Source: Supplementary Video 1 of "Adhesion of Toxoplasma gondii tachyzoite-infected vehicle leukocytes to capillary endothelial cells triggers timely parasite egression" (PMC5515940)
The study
The authors ask how T. gondii tachyzoites, carried in the blood inside leukocytes, pass to solid organs. They inject infected leukocytes into mice and image cleared lung and liver, and they co-culture infected leukocytes with primary mouse lung endothelial cells.

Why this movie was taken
It is a time-lapse of the co-culture. Spleen leukocytes from GFP mice (green, in the cytoplasm) were incubated for 24 h with DsRed-expressing tachyzoites (PLK/RED strain, red), cleared of remaining extracellular parasites, and added to unlabelled lung endothelial cells isolated from young C57BL/6 mice. Not every leukocyte is infected. There is one panel, with green and red fluorescence over a grey transmitted-light image. The printed clock reads 417.21 min in the first frame and 433.21 min in the last; what its zero refers to and the frame interval are not stated. Some frames are repeats. Scale bar 50 µm.

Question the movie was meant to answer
How do tachyzoites and the leukocytes carrying them behave over time when the leukocytes are in contact with endothelial cells?

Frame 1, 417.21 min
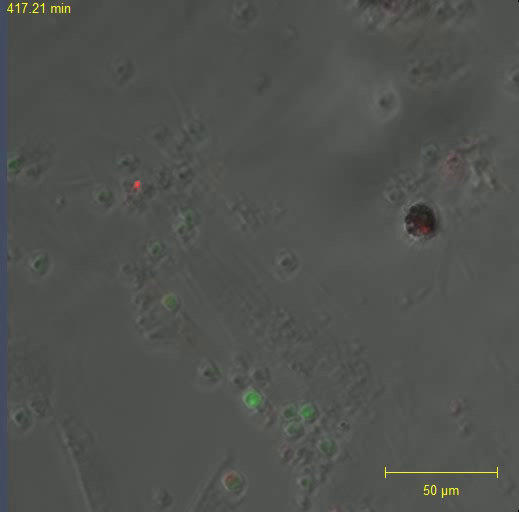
Leukocytes from a GFP mouse, some carrying DsRed tachyzoites, are resting on lung endothelial cells, the type that lines the vessels where blood-borne carriers would lodge. A tachyzoite is an obligate intracellular parasite: it glides on an actin-myosin motor, actively invades a host cell, and divides inside a parasitophorous vacuole. In other work it leaves by calcium-triggered egress, lysing its host, and infected leukocytes can also show altered adhesion and migration. The co-culture asks whether carriers take parasites across or into endothelium, or release them so that they infect endothelial cells directly.

At this moment the endothelial cells are flat and spread, with faint fibres and granular cytoplasm, and the leukocytes, about 8 µm wide, are mostly round and scattered or clustered over them. GFP varies greatly between cells, and most show no clear DsRed, so carriers are a minority. In two leukocytes DsRed coincides with or adjoins GFP, consistent with an internal parasite, though one lying above or below would look similar. One compact, strong DsRed body, 3–4 µm long, has no obvious GFP around it and lies beside granular endothelial material; it may be free, in an endothelial cell, or in a GFP-poor host. A dark, rounded, 15 µm cell with DsRed inside is probably dying. Weak diffuse DsRed-channel signal could be debris or autofluorescence. One frame cannot show movement or egress.

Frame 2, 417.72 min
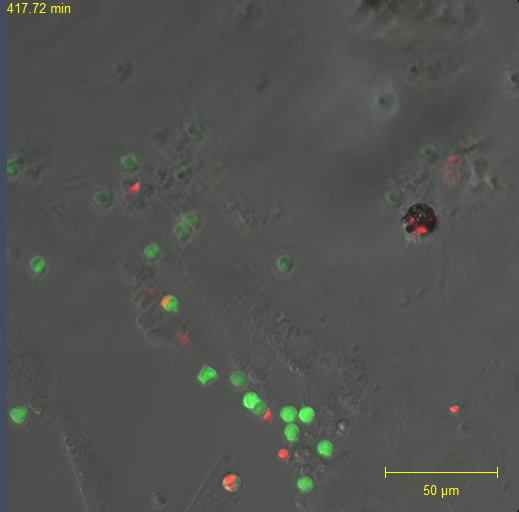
Carriers and uninfected leukocytes alike stay attached where they were for these 30 seconds, with no visible egress or crossing. GFP and DsRed both strengthen across the whole field at once, which is imaging, since no cell changes expression this fast. The stronger signal corrects my earlier reading: many dim leukocytes are clearly GFP-positive, and some weak DsRed signal came from compact bodies of tachyzoite size.

At least four such bodies lie outside obvious GFP cytoplasm, including one touching a leukocyte in the cluster. They could be free parasites, parasites inside unlabelled endothelium, or remnants of lysed carriers. The lowest leukocyte carries DsRed split by a narrow dark line, consistent with two tachyzoites sharing a vacuole after one division. The other carrier holds DsRed on one side, with GFP cytoplasm filling the rest, which supports an internal parasite. Most leukocytes remain round; one is angular, perhaps crawling or gripping the endothelium.

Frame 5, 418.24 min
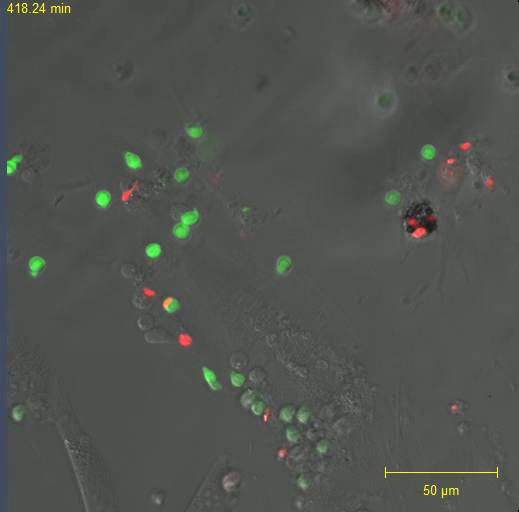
Leukocytes and parasites mostly hold their places; what changes is the depth being viewed. GFP sharpens in the upper leukocytes while it fades in the lower cluster, and DsRed fades in the lowest carrier, so the cells evidently sit at different heights. That fading is not egress, and the field-wide brightening I noted earlier was probably also refocusing.

The clearest candidate for real behaviour is the angular leukocyte, now a spindle about 13 µm long with little displacement. It may be polarising to crawl through actin remodelling, which can take under a minute, although a different section through a spread cell could look similar.

Two hazy DsRed signals outside GFP cytoplasm resolve into an elongated body about 5 µm long, consistent with one tachyzoite, and a rounder 6 µm body, possibly several together. Each adjoins an unlabelled cell, but neither is demonstrably inside it. The dark cell holds several separate DsRed bodies, suggesting multiple parasites.

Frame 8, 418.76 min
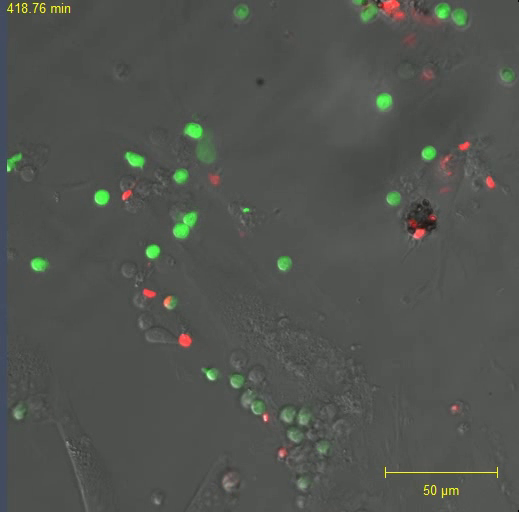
The spindle-shaped leukocyte has pulled itself in, from about 13 µm to a small rounded body with a thin tail on one side. Its close neighbours look unchanged, so refocusing alone is a poor explanation and real shape change is now better supported. Actomyosin contraction probably drives it, as when a crawling leukocyte retracts an extension, but its body shifts only about 2 µm, so this is not yet sustained migration. Another leukocyte has lost a small bulge at its edge, and an oval one now looks round.

Near the dark cell, diffuse DsRed resolves into several curved bodies, consistent with multiple tachyzoites in one host; this weakens my debris or autofluorescence reading there. A DsRed streak near the upper leukocytes shortens from about 11 to 6 µm, perhaps a gliding parasite or one of two leaving focus. A distant leukocyte group with adjoining DsRed becomes visible through refocusing, not arrival. No egress is evident.

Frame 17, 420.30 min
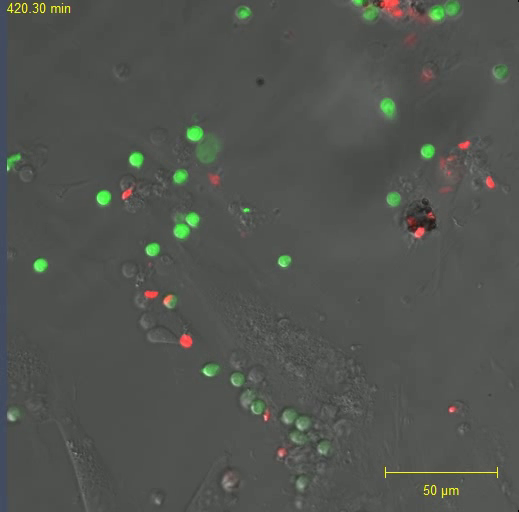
Several leukocytes without visible DsRed are repeatedly extending and retracting without travelling far, so they seem to be probing rather than migrating across the endothelium. The spindle-shaped cell stretches out again, pulls in, and ends as a plump oval only about 2 µm from where it began. Its earlier contraction was therefore one phase of a cycle. Two other leukocytes push out a bulge or arm and round up within about a minute, an angular one becomes round with a small tip, and an isolated one elongates to about 10 µm. Because these cells change out of step, refocusing cannot explain it. Local actin assembly followed by actomyosin contraction probably does.

The clear carrier stays round, but its DsRed turns: the long axis swings by about 35° within the first half minute and has largely swung back by 420.30 min, with GFP cytoplasm fitted against it throughout. That fit supports an internal parasite, but a round host gives no landmark to show whether the parasite turns inside it or the two rotate together. One cell cannot show that infection reduces motility. DsRed bodies outside GFP cytoplasm barely shift, including the one I suspected of gliding, so loss of focus now explains its shortening better. No egress or invasion is visible.

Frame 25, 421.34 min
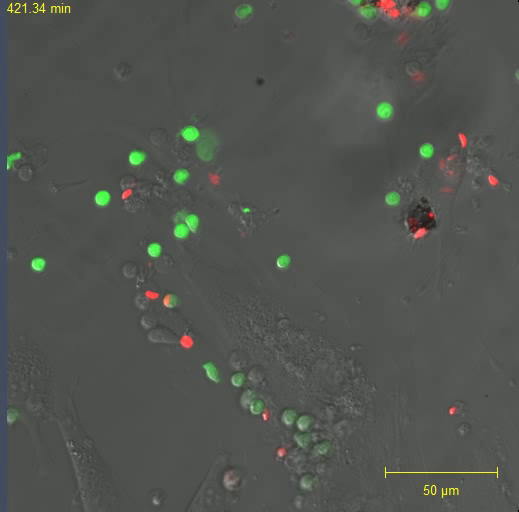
Some parasites outside GFP-positive cytoplasm now appear to move. Two elongated DsRed bodies near the dark cell change orientation, and one swings from nearly flat to an upright crescent about 6 µm long, with only about 2 µm displacement. Its shape fits a single tachyzoite, so active pivoting on its actin-myosin motor is plausible, though tumbling of a loosely held parasite could look similar. This qualifies my note that such bodies barely shift.

The repeatedly extending leukocyte rounds up, then re-extends to about 10 µm along a new axis, probably by rebuilding actin at a different edge. Another retracts its tail. One without visible DsRed travels about 7 µm outward, a plausible crawling speed, so not every leukocyte merely probes in place. In the upper cluster, two leukocytes and an unlabelled cell with adjoining DsRed shift about 5–7 µm together, suggesting shared drift or traction. The clear carrier remains round with its DsRed; no egress or endothelial entry is evident.

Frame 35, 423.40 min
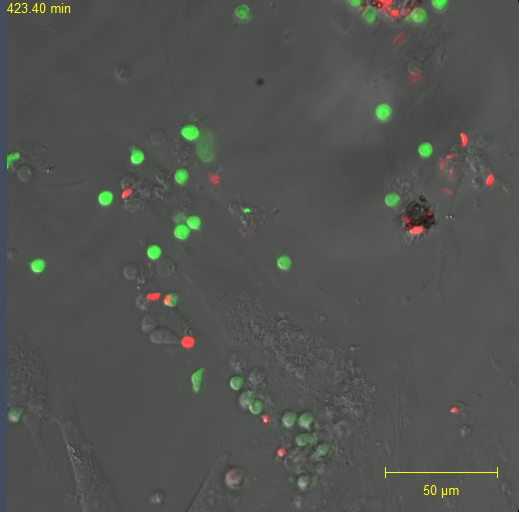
The repeatedly extending leukocyte now converts probing into travel. It moves about 7 µm over two minutes, away from the nearby leukocyte row, passing from a tailed form through a compact one to a wedge, while its neighbours barely shift. Drift is therefore unlikely, and amoeboid crawling by front actin assembly and rear contraction is probable. This revises my view that it stayed in place. Another leukocyte retracts its tail and rounds up.

Parasites outside GFP cytoplasm turn without going far. The slanted one beside the debris near the dark cell swings upright, and the elongated one beside the clear carrier tilts, both mostly in the last half minute. Tethered tachyzoites pivoting on their motor would fit, but passive tumbling remains possible.

The rounder DsRed body stays at the tapered end of an unlabelled cell, and a dark line across it now suggests two adjoining tachyzoites. The clear carrier remains round and keeps its DsRed; no egress or invasion is visible.

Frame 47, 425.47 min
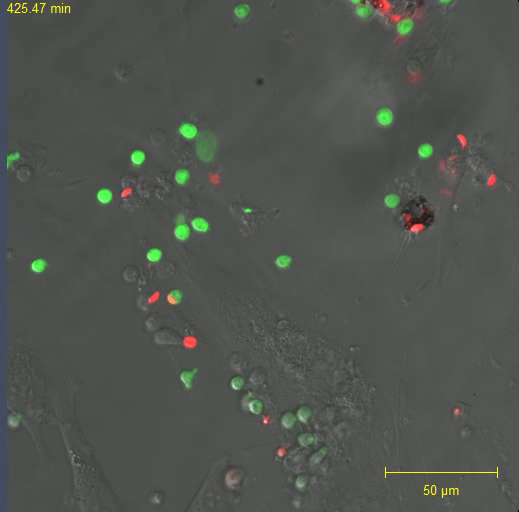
The crawling leukocyte keeps travelling but is steering differently. It moves about 4 µm sideways while its wedge becomes a body with a retained thin arm and a second corner, probably as actin builds a new front before the old extension is withdrawn. At the infected mass at the field's edge, another leukocyte crawls about 7 µm along its border while neighbours shift in other directions, so drift cannot explain it. It sends a thin process ahead to a hazy DsRed body just outside the mass, and its cell body then follows, so the process is a leading protrusion. A paired leukocyte elongates and pulls about 2 µm away from its partner.

The clear carrier shifts about 2 µm, and in the last minute its DsRed swings about 50° around the host, with GFP cytoplasm still fitted against it. That fit supports an internal parasite; the round host cannot show whether it turns too. The carrier also widens from about 7.4 to 8.2 µm and its GFP rises by about 70% while the other leukocytes stay steady, so this one cell is probably lifting or thickening into focus. The tapered unlabelled cell and the DsRed body at its tip also shift slightly together, suggesting attachment or containment. The elongated body beside the carrier tilts again without gliding away. No egress or endothelial entry is visible.

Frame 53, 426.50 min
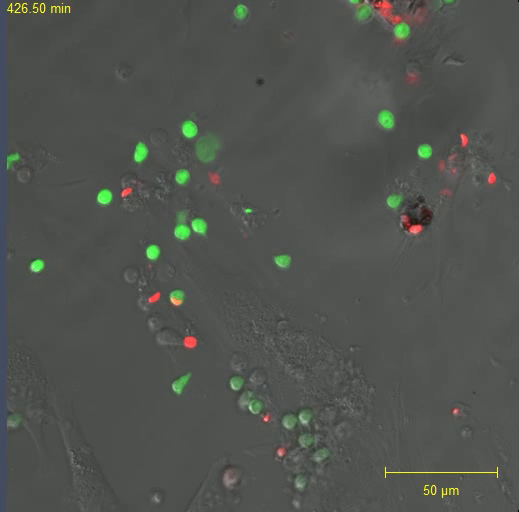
Uninfected-looking leukocytes keep polarising and crawling, and the steering cell now commits to a direction. It moves about 4 µm in two even steps, losing its second corner and becoming a teardrop whose narrow end trails. The arm I described as an old extension is therefore now its tail, probably being drawn in by rear contraction. A round leukocyte beside the granular debris first shows a hazy bulge, then elongates to about 10 µm and shifts about 2.5 µm the same way, a likely start of crawling. The leukocyte bordering the infected mass advances by about 2 µm and now abuts the DsRed body it had reached toward.

The carrier stays round and extends no arm. It moves nearly 3 µm and comes most of the way back, ending about 1 µm from where it began, while its DsRed travels about another 40° around the host, mostly in the last half minute and still fitted against GFP cytoplasm. Continued turning in the same sense would fit a parasite becoming motile inside its host, but rotation of the whole cell would look the same. Near the dark cell, the slanted parasite tips upright with little displacement, by pivoting or passive rocking. The dark cell's opaque material thins on one side while DsRed remains, perhaps from continuing breakdown, or rotation or focus. No egress or invasion is evident.

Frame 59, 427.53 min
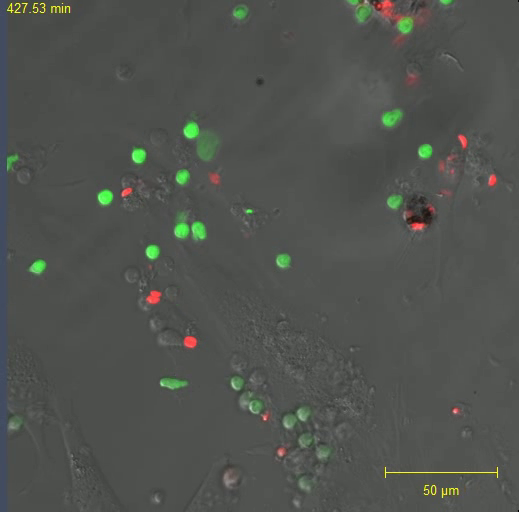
A tachyzoite has now left the clear carrier, and the host leukocyte has lysed: the first visible egress. Within the first half minute its DsRed shifts about 100° around the host to a new exit point and pushes out of the side as a narrow projection, while the host keeps all its GFP. By the next half minute the parasite lies about 10 µm from its starting place, beside the elongated tachyzoite already there, and the host is a GFP-less, rounded ghost that has lost at least 85% of its signal. Neighbours keep their GFP, so refocusing is unlikely; cytosolic GFP probably leaked through a ruptured membrane. The order matters: the host still held its cytosol when the parasite was part-way out, so wholesale leakage accompanied or followed exit and did not precede it.

In other work, calcium signalling activates parasite motility and secretion of a pore-forming protein, TgPLP1, which permeabilises the vacuole; how far it also acts on the host plasma membrane is unknown [PMC4223073, PMC6294395]. Some unlabelled round cells beside DsRed may likewise be lysed carriers. The freed parasite shows no clear endothelial entry.

Meanwhile the crawling leukocyte stretches to about 13 µm and reorients.

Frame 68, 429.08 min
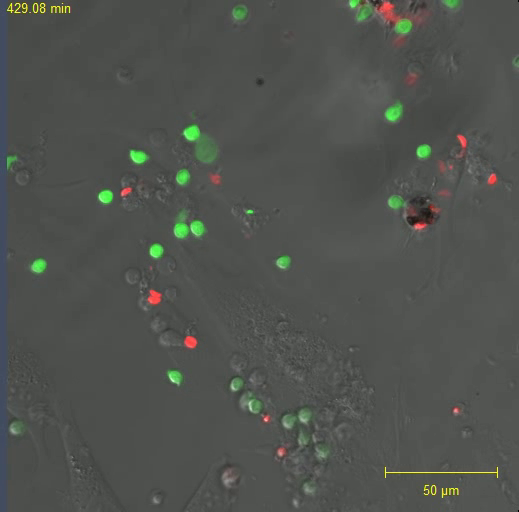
The freed tachyzoite has stalled after egress. It stays against the elongated one, the upper of the two tilting only slightly, with no gliding away and no clear entry into endothelium or a new leukocyte. They may be loosely attached to each other or to the adjacent unlabelled cell, or paused before invasion. No GFP returns at the carrier's former site while neighbours stay labelled, which strengthens the case for lysis.

The larger parasite movement is now in the multiply infected host near the dark cell. One of its DsRed bodies brightens, then within half a minute lies about 5 µm away, curved around a rounded structure beside the upright crescent, while the diffuse DsRed around it fades. A tachyzoite moving within or out of that host would fit; one body leaving focus as another enters it could look similar.

The crawling leukocyte contracts from about 13 to 9 µm, mostly in the first half minute. It briefly holds two projections, then becomes a wedge with a short trailing tip, having moved only about 3 µm toward the tapered cell bearing DsRed. Its stretch was therefore one phase of a crawling cycle, probably ended by actomyosin contraction. Other leukocytes without visible DsRed change shape out of step: one retracts its tail, one extends briefly and rounds up, and another becomes angular. No second egress is demonstrable.

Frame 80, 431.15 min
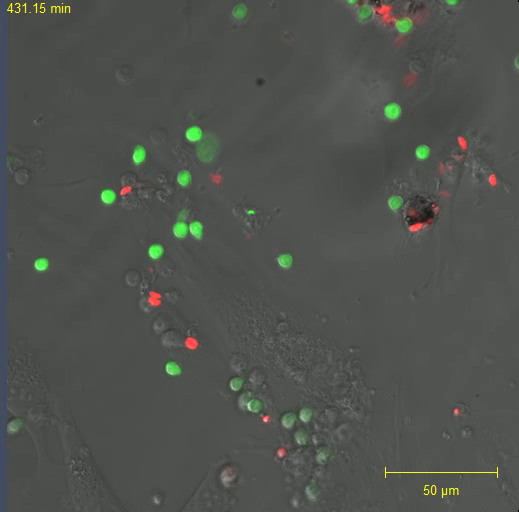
The freed tachyzoite still has not found a new host more than three minutes after egress. It lies beside its companion, the upper of the two settling almost parallel to the lower with a thin dark gap between them. They therefore seem to be separate parasites, held in place by the substrate or neighbouring cells, and neither glides off or visibly enters a cell.

The crawling leukocyte meanwhile advances about 4 µm toward the tapered unlabelled cell. It first stretches into two opposing projections, draws in the leading one, then retracts its tail into a plump oval, consistent with rear contraction bringing the body forward. It has not reached the parasite there, so contact or uptake cannot be claimed.

Another leukocyte trades its wedge for an oval on a new axis, while one above the dark cell elongates and rounds up. A leukocyte at the field's edge loses most of its GFP signal within 30 seconds, but it may simply have crawled out of view. No second egress is demonstrable.

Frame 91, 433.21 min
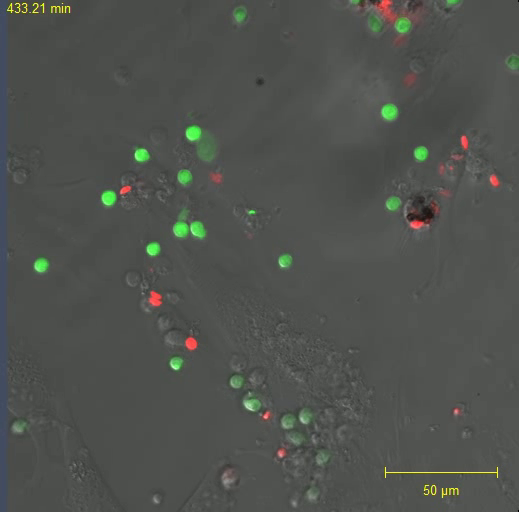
The freed tachyzoite is still beside its companion more than five minutes after egress, with no visible entry into a cell. The upper of the two tips steeply again within the first minute and stays tilted, so the near-parallel arrangement I described as settling was temporary. Pivoting while held at one end would fit, but passive rocking remains possible.

Leukocytes without visible DsRed keep crawling. The tracked one rounds up and advances about 3 µm toward the tapered cell, still short of its DsRed body. Another, bordering the infected mass, travels about 6–7 µm, mostly in the second minute. One near the debris rounds up, stretches along a new axis, then contracts, another probable actin-driven protrusion and myosin-driven retraction cycle.

Over the movie, one carrier lyses and releases its parasite amid motile leukocytes. This supports local release as a route to endothelium, but neither endothelial infection nor carrier transmigration is shown.

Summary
*T. gondii* tachyzoites live inside host cells until they break out, then use their own actin-myosin motor to reach a new host. Here GFP leukocytes, a minority visibly carrying DsRed tachyzoites, rest on lung endothelial cells. From 418 to 427 min many leukocytes without visible DsRed repeatedly extend and round up. One then crawls, ending about 16 µm from its 418.76 min position by 433.21 min. The clearest carrier stays round, with DsRed fitted against GFP cytoplasm. Its DsRed turns briefly at 419.27 min, then moves steadily around the host from about 425 min, as the carrier also brightens and widens. At 427.02 min the parasite is part-way out and the host still holds its GFP; by 427.53 min the parasite lies outside, next to another tachyzoite, and the host is a rounded ghost without GFP. Neighbours keep their GFP, so the host membrane probably ruptured during or just after exit. The freed parasite stays beside its companion to 433.21 min, tilting but entering no cell visibly. Other DsRed bodies outside GFP cytoplasm mostly turn in place. Early field-wide brightening came from imaging, so the 417 min frames do not support fine comparisons.

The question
The movie answers it partly. It clearly shows one tachyzoite leaving a leukocyte in contact with the endothelial culture, within about a minute: inside at 426.50 min, emerging at 427.02 min, outside at 427.53 min. Ghost and parasite remain separate at 433.21 min. Leukocytes without visible DsRed crawl and change shape throughout, whereas this carrier barely moves; one carrier cannot establish that infection reduces motility. In other work on brain endothelial monolayers, infected dendritic cells lose the hypermotility they show on collagen but move about as much as uninfected ones [PMC8254729]. Tachyzoites can therefore be released locally, which makes direct endothelial infection possible. The movie does not show endothelial invasion or carrier transmigration, nor that endothelial contact triggered egress, because there is no endothelium-free control.

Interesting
First, several unlabelled, leukocyte-sized round cells lie near DsRed bodies and resemble the new ghost. They may be earlier lysed carriers, so egress could be commoner than one event suggests. Confidence is moderate; imaging from the start of co-culture with a membrane-impermeant death dye would test it.

Second, the tapered unlabelled cell attached to a DsRed body shortens between 418.76 and 433.21 min. Its body shifts about 8 µm toward that DsRed body, which moves only about 3 µm, and the round unlabelled cell touching it travels about 9 µm the same way. A tether or the parasite could be pulling on both if they adhere to each other, but a shared pull from the endothelium beneath fits at least as well; an endothelial cell at the field's edge also shifts several micrometres. The movement is clear, its cause uncertain. Membrane labelling and parasite motor inhibition could separate these.

Third, the crawling leukocyte turns around the time of egress and then approaches the tapered cell, not the freed parasite directly. It could be sensing material from lysed cells or parasites, but random turning is equally plausible, so confidence is low. Tracking many leukocytes around induced egress and laser-lysed uninfected cells would test it.

